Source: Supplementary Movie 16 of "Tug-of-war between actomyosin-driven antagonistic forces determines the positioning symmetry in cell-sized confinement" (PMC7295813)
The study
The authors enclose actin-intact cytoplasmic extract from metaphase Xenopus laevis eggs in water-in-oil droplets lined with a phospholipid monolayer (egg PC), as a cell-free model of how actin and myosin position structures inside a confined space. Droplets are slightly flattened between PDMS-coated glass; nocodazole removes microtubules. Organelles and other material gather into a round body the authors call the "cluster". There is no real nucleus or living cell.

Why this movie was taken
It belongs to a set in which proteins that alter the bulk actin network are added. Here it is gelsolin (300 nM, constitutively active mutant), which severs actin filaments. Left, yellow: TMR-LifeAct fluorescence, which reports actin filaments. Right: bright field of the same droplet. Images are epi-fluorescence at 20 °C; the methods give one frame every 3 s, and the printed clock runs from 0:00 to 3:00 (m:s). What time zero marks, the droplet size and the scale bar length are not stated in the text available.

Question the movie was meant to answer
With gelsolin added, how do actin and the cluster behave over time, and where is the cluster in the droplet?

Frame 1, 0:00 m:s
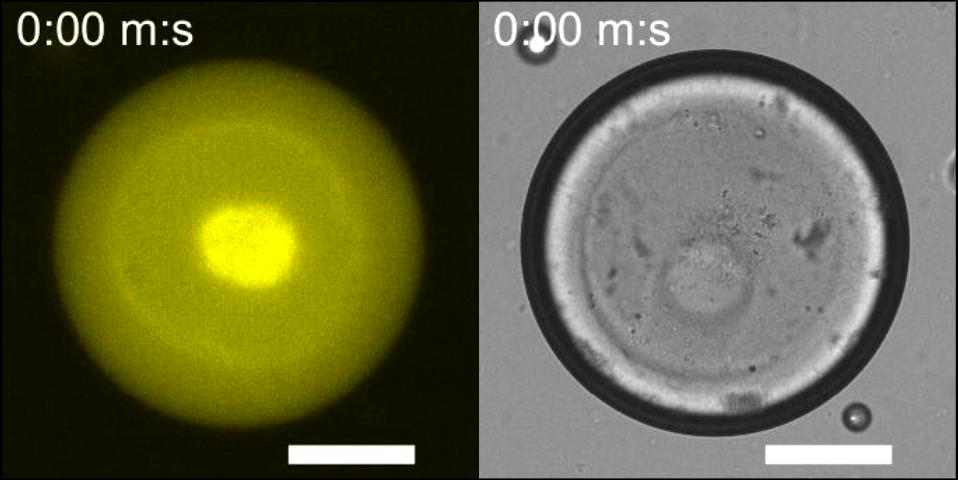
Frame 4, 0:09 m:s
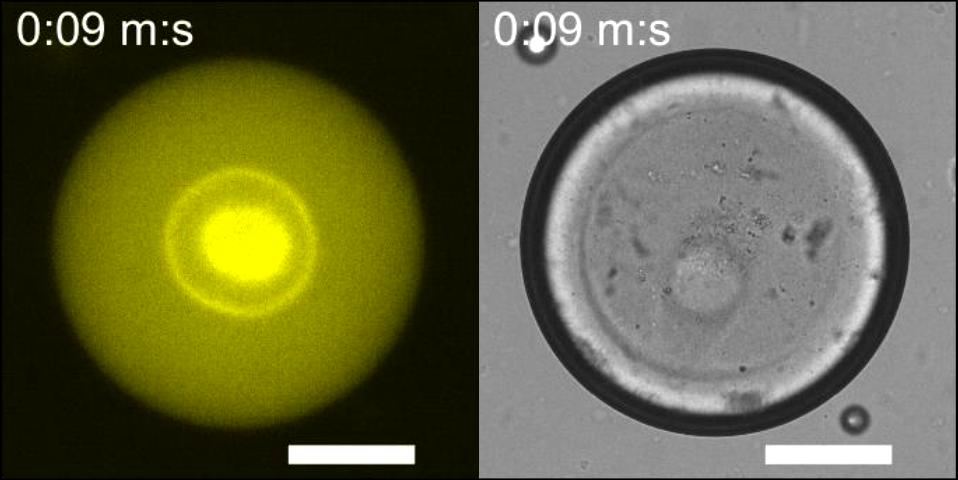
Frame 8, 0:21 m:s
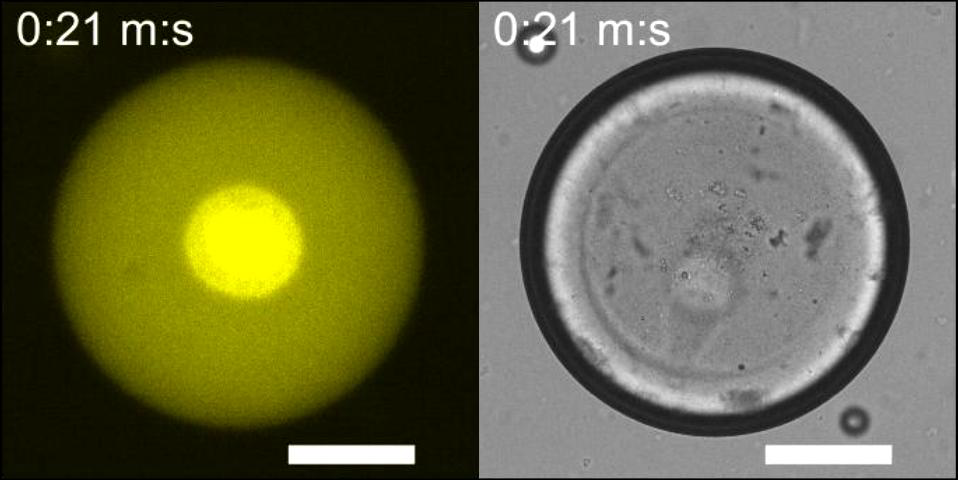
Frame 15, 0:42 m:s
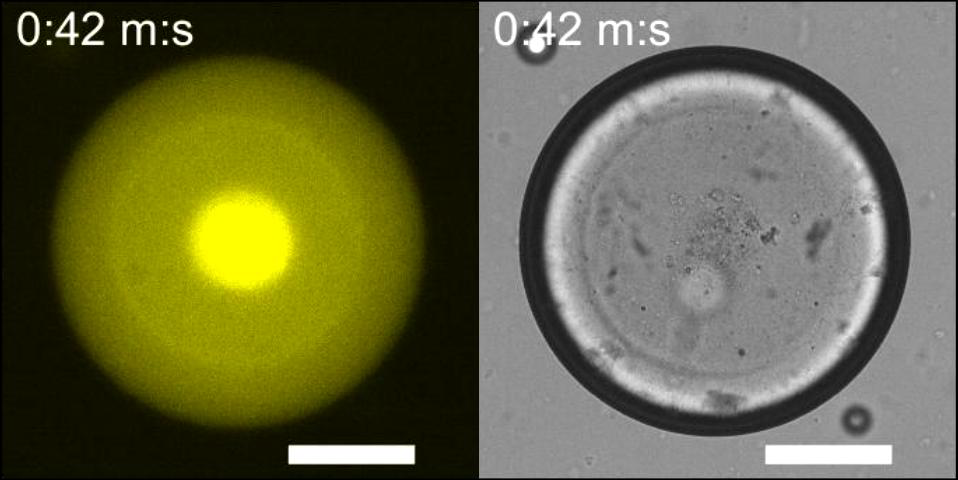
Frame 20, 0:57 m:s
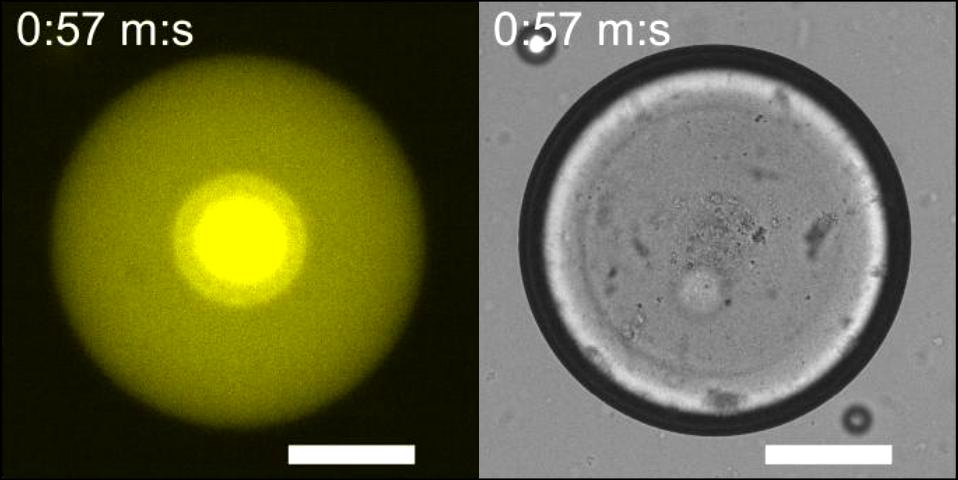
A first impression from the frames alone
A small particle appears to ride in with the first contraction and then return outward: possible fluid backflow or network recoil. Seen: a dark doublet starts at roughly 0.75-0.8 of the droplet radius and moves inward as the first LifeAct ring closes. By 0:15 it is just outside the shell, at roughly 0.4 (by eye). What looks like the same doublet is then further out at 0:18, 0:21 and 0:24, ending near 0.7. From about 0:45 to 1:21 a similar doublet stays there and is not carried in by the second ring. Between about 2:12 and 2:24 it shifts outward again. Granule clumps nearby stay inward meanwhile. Known: a network contracting inside a closed incompressible droplet must displace fluid outward. Inference: a particle released from the network could report that counterflow, or elastic recoil of torn network behind the shell. The notes describe only inward hauling. The identity of the doublet between 3 s frames is my main doubt.

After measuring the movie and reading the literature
A dragged granule pair snaps back outward
In one droplet of frog-egg extract, one pair of granules is pulled inward behind a contracting actin ring and then shoots back almost to where it started within about 9 seconds while the few neighbours we could follow did not go with it; a stretched tether letting go is the likeliest cause, but the tether was not seen.

Actin rings sweep inward through these droplets about every 45 s and carry granules to a central cluster. The first reader thought one granule pair went in with a ring and came back out. It did: 1 pair, 1 large return, 1 gelsolin movie. What drove it could not be tested, because the movie has no inert beads, no depth and only one frame per 3 s.

Seen. The pair lies beside the small upper-right smudge. Over frames 2-6 its midpoint travels from 128.6 to 72.2 px from the centre, behind the ring. It then reverses: 79.4, 115.5, 128.9, 130.3 px in frames 7-10. The largest step is 9.6 um/s. The nearby smudge moves about 1 px at most, so this is not drift. Between frames 7 and 8 the object matches in both directions with a correlation near 0.9; the step from 6 to 7 was joined by eye.

Bulk fluid backflow is a poor account. It should peak while the ring moves fastest, but the return comes after the ring has slowed. One nearby dot moves 1 px in frames 6-8 and then slides sideways, another moves slightly inward, and clumps continue inward. These are few and may be held by network. The mean velocity of outer granules is near zero then, but that measurement could not register steps above 16 px.

Untested: the mechanism. Recoil from a stretched attachment fits the radial path, the return to the starting radius, and a peak about 1.6 times the fastest ring step here and about twice the published gelsolin wave speed. Several measurements go against it. LifeAct shows no strand. The first outward step is smaller than the second. The pair starts outward again after frame 10. A second granule jumped 12 px outward in frames 16-17 as new material arrived, then returned. These suit active pulling, the paper's bridge mechanism, which I put at about 30% against 45% for recoil.

Elsewhere, 0 of 2 movies seen by kymograph show a second fast snap. The automatic search missed the known event when chained, so absence is weak. Some outer granules creep outward between rings, but the average is small and noisy, mostly inward in the control, and one alpha-actinin track dissolved on direct viewing.

The nearest result is in the source paper: bridges pull the whole cluster outward, and it rebounds when cut. Its gelsolin figure has no granule tracks. What is left as new is one small, fast, outward return without a cut.

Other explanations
Active pulling by an actomyosin bridge or by the next ring gathering at the boundary: about 30%. For: radial, boundary-directed, the later outward creep, the frame 16-17 jump of another granule, and the paper's evidence that bridges pull the cluster. Against: faster than the wave speed that the paper's model assigns to bridges, and no LifeAct strand. A small load could move faster than the cluster.

Flow confined to another depth: about 10%. Not testable in wide-field images of a droplet in a 100 um chamber.

Bulk fluid counterflow for the fast event: about 8%. For: expected physics (PMC7173961). Against: the few neighbours do not go out, and the timing is late (after the ring slows, not while it is fastest). Limit: those neighbours may be held by network, and the mean velocity test (-0.3 to +0.6 px per frame, frames 6-11) had a 16 px search limit and so could not have caught a 36 px step.

Different particles crossing the focal plane: about 7%. Against: intermediate positions, same contrast, match about 0.9.

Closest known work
PMC7295813 (source, opened): bridges pull the whole cluster outward between waves, and cutting them lets it move back in. This is the nearest result. Left as new: one granule pair, not the cluster, returning outward at about 10 um/s without a laser cut.

PMC7173961 (opened, passages): two-phase network and cytosol model; transient boundary links broken by network rupture. Differs: the aggregate, with outward motion about 1 um/min; no granule snap-back in the passages read.

PMC13639344 (opened, passages): review of these waves and the tug-of-war; no recoil event in the passages read.

PMC6018151 (abstract only): contracting actomyosin sheets drive fluid flow.

PMC7759381 (abstract only): organelles, F-actin and soluble dye move together in frog extract.

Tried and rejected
First looked at the wrong (right-hand) smudge, where a clump only moves inward. Wide-search matching gave many false long jumps in textured movies. Chained tracking missed the doublet, so its negatives do not count. High-pass LifeAct showed no tether. Rim-mark tracking caught the window corner in frames 1-10 and the doublet in frames 14-16, so it is not evidence. In the alpha-actinin movie, an apparent outward track in the kymograph (276-288 degrees, frames 10-22) was not a clear single particle when viewed directly; such tracks there are tentative. Slow outward creep was confirmed by eye for one gelsolin granule (frames 34-46) and two control dots (frames 27-40). Mean outward velocity between rings is only about 0-1.5 px per frame and noisy, and in the control it is mostly inward. Droplet spreading adds about 0.1 px per frame.

